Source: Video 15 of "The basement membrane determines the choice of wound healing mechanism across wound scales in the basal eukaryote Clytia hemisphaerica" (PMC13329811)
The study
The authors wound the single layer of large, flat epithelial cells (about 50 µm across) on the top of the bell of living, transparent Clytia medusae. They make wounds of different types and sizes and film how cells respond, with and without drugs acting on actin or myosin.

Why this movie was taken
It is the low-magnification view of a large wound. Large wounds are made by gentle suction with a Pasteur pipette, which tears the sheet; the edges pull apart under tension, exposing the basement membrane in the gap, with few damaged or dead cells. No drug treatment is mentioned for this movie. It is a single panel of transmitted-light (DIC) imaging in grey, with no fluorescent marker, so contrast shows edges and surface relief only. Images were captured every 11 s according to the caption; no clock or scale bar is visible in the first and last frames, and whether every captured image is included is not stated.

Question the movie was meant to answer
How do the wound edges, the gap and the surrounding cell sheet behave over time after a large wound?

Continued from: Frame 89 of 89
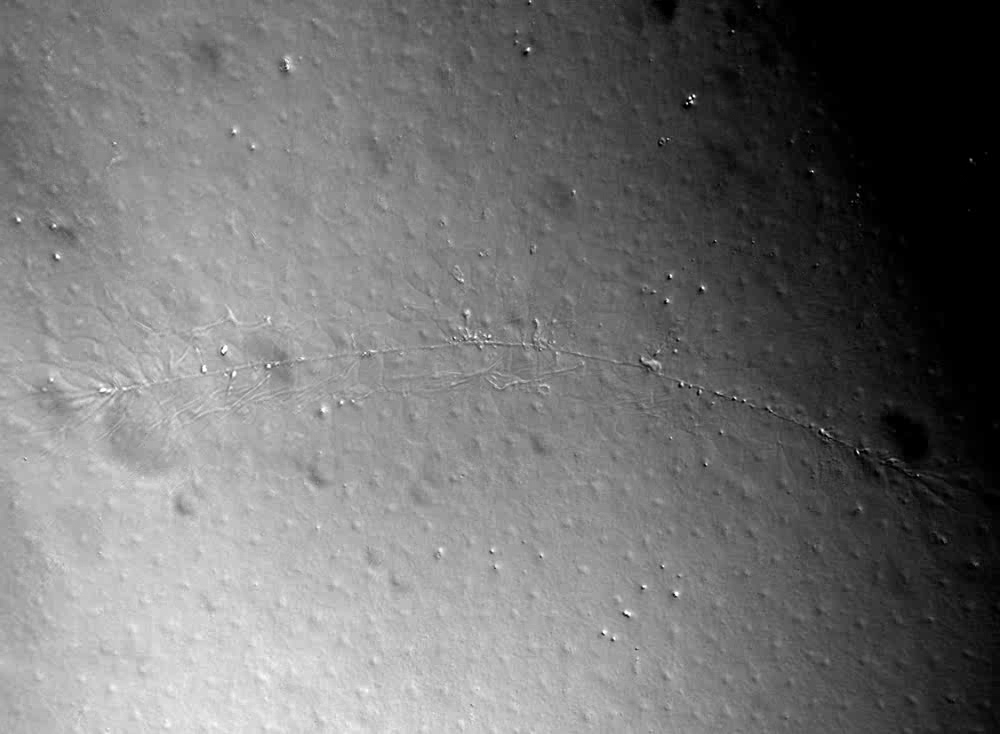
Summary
The flat exumbrella cells repair the tear by drawing the connected sheet inward while its edges spread over bare basement membrane. Times assume one frame per 11 s. At first the bunched margins and the cells behind them advanced together as both corners zipped. By about 4.6 min (frame 26) the middle of the gap had lost roughly half its width, and even distant landmarks had converged by about nine-tenths of that loss. From then to 6.6 min (frame 37) distant landmarks supplied only about 60% of the narrowing, and from there to 7.9 min (frame 44) about a third, as thin scalloped fronts, probably lamellipodia, outran the sheet. Facing fronts first touched at about 7 min (frames 37–42), closed the pocket near the blunt end by about 9 min (frame 50), and sealed the middle slit by about 11 min (frame 60). Short pleats crossed each part of the seam after it formed and then faded. The seam held until 16 min (frame 89) while the sheet eased back slightly and a small scrap of probable debris left it. Corner creases persisted.

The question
The movie answers the behavioural question clearly and the mechanism only partly. The edges advance from both sides without reopening (frames 1, 12, 26), and the gap shortens by zipping at its ends while it narrows. The surrounding sheet follows, most strongly early on, and largely stops once the fronts meet. By frame 53, distant landmarks have converged by about two-thirds of the original mid-gap width and nearer ones by about 85%, so local spreading near the edge supplies the rest. Facing fronts meet between frames 37 and 60, forming a continuous seam that lasts to frame 89. In earlier *Clytia* work, similar fronts contained lamellipodial actin, and myosin-dependent contraction followed their meeting [PMC5735930]. DIC cannot show actin, myosin, forces or junctions here, so these remain inferences, and a contractile edge cable is not excluded.

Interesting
First, contraction seems to follow contact in a staggered way. Short pleats cross the tapered seam near its tip (frames 19–37), then partway along (50–53), then beside the large knot (56–60); on the blunt-half seam they are sharpest at 60–66 and mostly gone by 76. This resembles the wave of zippering, contraction and relaxation reported in *Clytia* [PMC5735930]. I am confident of the pleats, moderately of the cause; labelled myosin or blebbistatin in a large wound would test it.

Second, the fronts cover the last middle stretch unequally: the seam lies close to the knots on the large-knot flank but farther from the folds on the other (frames 53, 60). One margin may protrude more, or its sheet may resist less. Confidence is moderate; labelled membranes and single-cell tracking would test it.

Third, the sheet gives back some of its movement. Distant landmarks begin to separate at about frame 50, before the last slit closes, and return about a sixth of their convergence by frame 89, while both flanks lengthen along the wound by about 2%. Expansion in both directions fits relaxation of gathered cells, but also slow flattening of the bell. Strain maps from labelled nuclei in immobilised bells, with and without myosin inhibition, could distinguish these.

